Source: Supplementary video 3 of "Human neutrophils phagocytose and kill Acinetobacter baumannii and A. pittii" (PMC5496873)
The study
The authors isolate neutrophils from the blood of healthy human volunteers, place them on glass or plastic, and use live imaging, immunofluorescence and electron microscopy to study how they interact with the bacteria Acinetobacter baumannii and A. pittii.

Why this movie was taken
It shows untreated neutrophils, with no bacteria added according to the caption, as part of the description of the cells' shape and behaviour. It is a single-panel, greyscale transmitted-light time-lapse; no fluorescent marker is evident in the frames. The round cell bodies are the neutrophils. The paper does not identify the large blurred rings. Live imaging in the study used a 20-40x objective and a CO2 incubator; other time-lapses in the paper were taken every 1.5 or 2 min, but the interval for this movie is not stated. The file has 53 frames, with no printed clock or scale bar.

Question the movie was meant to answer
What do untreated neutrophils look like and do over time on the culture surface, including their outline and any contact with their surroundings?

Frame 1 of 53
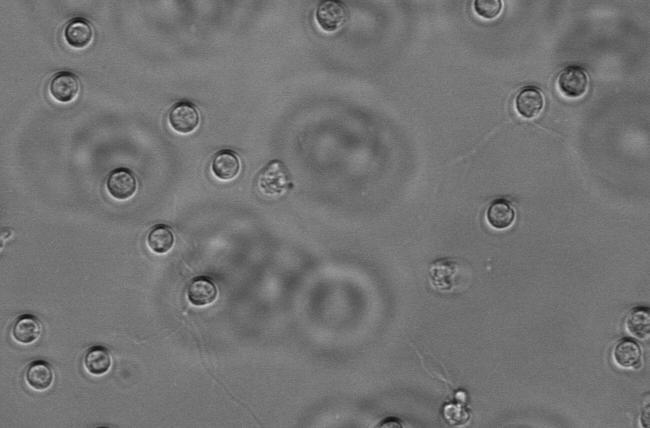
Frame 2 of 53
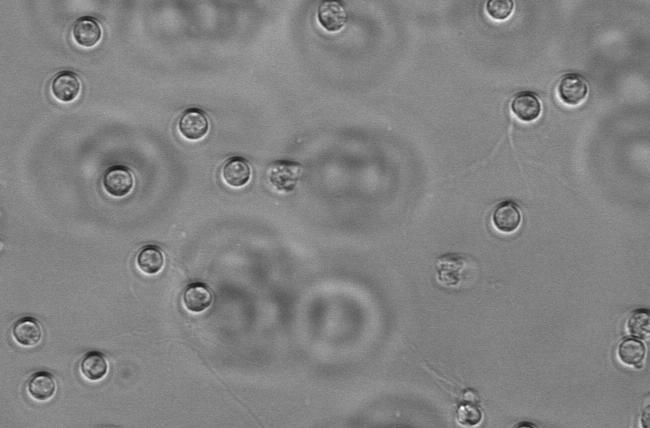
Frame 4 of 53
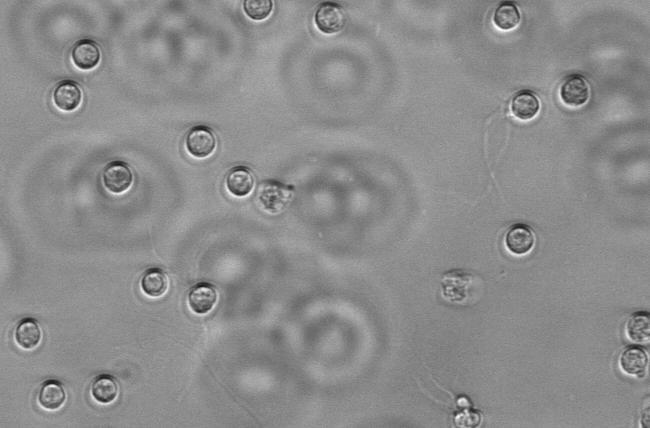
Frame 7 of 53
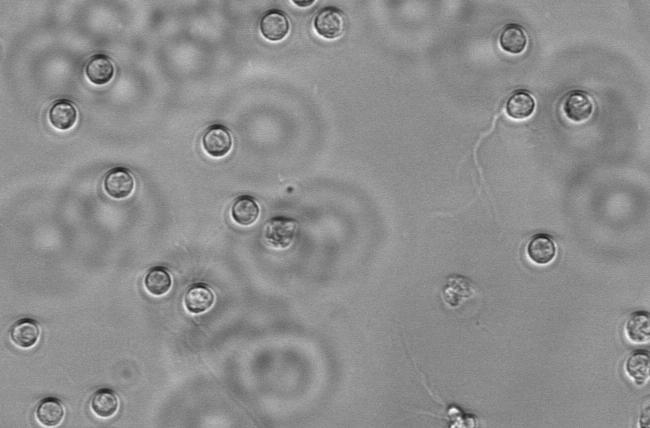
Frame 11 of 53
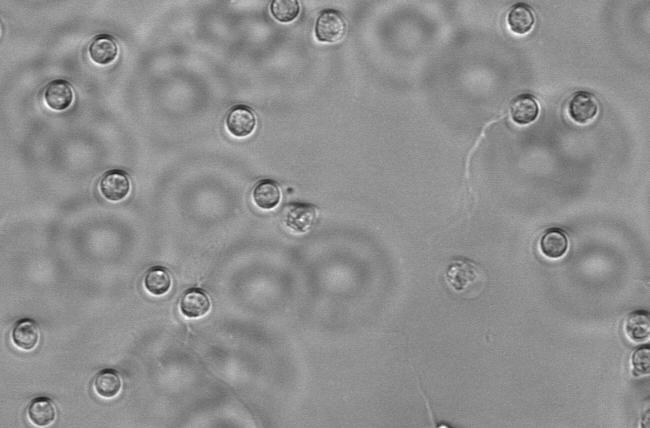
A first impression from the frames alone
Fibre-bearing neutrophils end displaced opposite to strand-free ones, as if the fibres act as sails. Seen: strand-free mobile cells sway but end displaced to the right. The upper-middle and left cells move by roughly four to six cell diameters, and the right-hand cell leaves at the right edge. The upper-right strand cell ends about two diameters to the left, and the lower-left strand cell about four diameters left and four down, the general direction of the blurred suspended cells. In frames 32-35 the upper-right cell keeps moving left after loose cells have stalled or turned back. Inference: long flexible fibres may reach into the upper, opposite current and transfer its drag to the cell. If so, such extensions would change the force on a weakly attached neutrophil without any crawling. The notes treat towing frame by frame; the net split between the two groups is stronger evidence. It is only two cells, and the upper-right cell also moves with the surface cells in frames 37-44.

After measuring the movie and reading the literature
Two threaded neutrophils drift against their neighbours
In one film of resting human neutrophils, the two cells with the clearest long threads ended up to the left, like the cells floating above, while all 13 measured cells without an obvious thread ended up to the right; whether the threads pulled them was not tested.

First, what could not be tested: no fibre was cut, no flow was controlled, cell height was not measured and fibres were not scored blind. The drift is seen; its cause is not shown.

Untreated human neutrophils rest loosely on the dish while blurred, suspended cells pass above. The suspended cells travel down and left; most surface cells sway and creep right. The first reader noticed that two cells with long fibres ended on the other side of this divide and proposed that the fibres act as sails.

The split is real in this film. Both fibre cells (2 of 2) ended left, by 63 and 117 px, and 13 of 13 measured cells without an obvious fibre ended right. Six other tracked cells were left out; one of these, at the lower-left edge, moved 7 px left, and another not at all. Seven of the 13 tracks are stitched. The permutation value of 0.0095 is the smallest possible with two cells, on a contrast chosen after looking.

Frame by frame, both fibre cells follow the suspended cells' sideways motion more than ten free cells do, but with three-frame averaging the upper-right cell is no different from several free cells. A leftward swing in frames 26-34 also took free cells left, one by 56 px.

The upper-right cell is the better case for towing. Its fibre streams down-current, the tip sweeps left at about the suspended cells' sideways speed, and after it has lengthened to about 237 px the cell keeps moving left in frames 32-35 while its neighbours stall or turn. Drift stops once the fibre catches near the central cell. Against this, the same cell hardly moved sideways for 20 frames with its fibre out, moved in frames 22-24 before the fibre was longest, and the fibre's span shortened as it advanced, which would also fit reeling in. The fibre lies largely in focus, so its reach into the upper current is inferred.

The lower-left cell fits worse: most of its fibres trail behind it, and it turns bright as if lifted or deformed. After frame 37 both cells move slightly right.

The other movies cannot test this. The source paper calls the fibres large filopodia and reports no drift in what I read or viewed. The nearest opened paper shows tethers and slings of rolling neutrophils that bear load and follow streamlines, but hold cells back. What remains new is one possible towed cell. Controlled flow, many blind-scored cells and fibre cutting would decide it.

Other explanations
1. The cell body rises into the upper current. For: the lower-left cell turns very bright, as if lifted or deformed, at frames 18-19 and 32-33. Against: brightness did not clearly predict its steps; the upper-right cell stays sharp. About 35% lower-left, 10% upper-right.
2. The fibre is held ahead and shortens, reeling the cell in. For: published cytonemes retract; upper-right end-to-end length falls in frames 31-35 while the cell advances. Against: the upper-right tip keeps moving away. About 15% upper-right; for the lower-left, pull by its short fibre or release from its fan, 25%.
3. Different local surface flow at those positions. For: flow is uneven, and shared leftward swings occur. Against: near neighbours TR, R, D and BL3 end to the right. About 15%.
4. The tip is stuck to a suspended cell that tows it. No ring was seen to stay with the tip, but this was not measured. About 10%.
5. Chance grouping of two cells, chosen after looking and with unblinded labels. About 10-15%.
6. Active crawling: bodies stay round and sway passively. Under 5%.
Stage drift is excluded: groups move opposite ways in one field.

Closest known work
Nearest: PMC4928115 (opened, passages): mouse neutrophils rolling under strong shear form load-bearing tethers behind and slings ahead that align with streamlines. Same: flexible membrane fibres swing with flow and carry force. Differs: tethers there hold the cell back. Left as new: only the possible case of a fibre pulling a loose cell against its neighbours' drift.
PMC3736131 (opened, passages): human neutrophil cytonemes up to 100 micrometres catching and reeling in bacteria. Same cell type and length; differs: active capture, no cell drift.
PMC7014225 (opened, passages): review of flexible cytonemes versus NETs; no towing in the passages found.
PMC8230032 (not opened, abstract opening only): neutrophil tether mechanics.
PMC4221155 (not opened, abstract opening only): NETs anchored to neutrophils in mouse vessels.

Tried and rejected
A radially averaged template fired on rings and was replaced; an offset first tracker broke tracks. Automatic speck tracking failed because passing cells captured it. Brightness as a height gauge for the lower-left cell was uninformative: 38 frames passed the threshold, mean x step -2.6 bright against -1.4 otherwise. A suspected fibre on cell R, which would contradict the idea, proved at high zoom to be separate tailed debris; R does put out short blebs. A third, blebbing cell with strands at the bottom edge went slightly left and left the field near frame 10; its template scores (0.3-0.7) are too poor to count, and its strands trail up and left, not down-flow. Tip positions are by-eye, unrepeated readings. Upper-right y velocity barely correlates with rings (r 0.14-0.23).

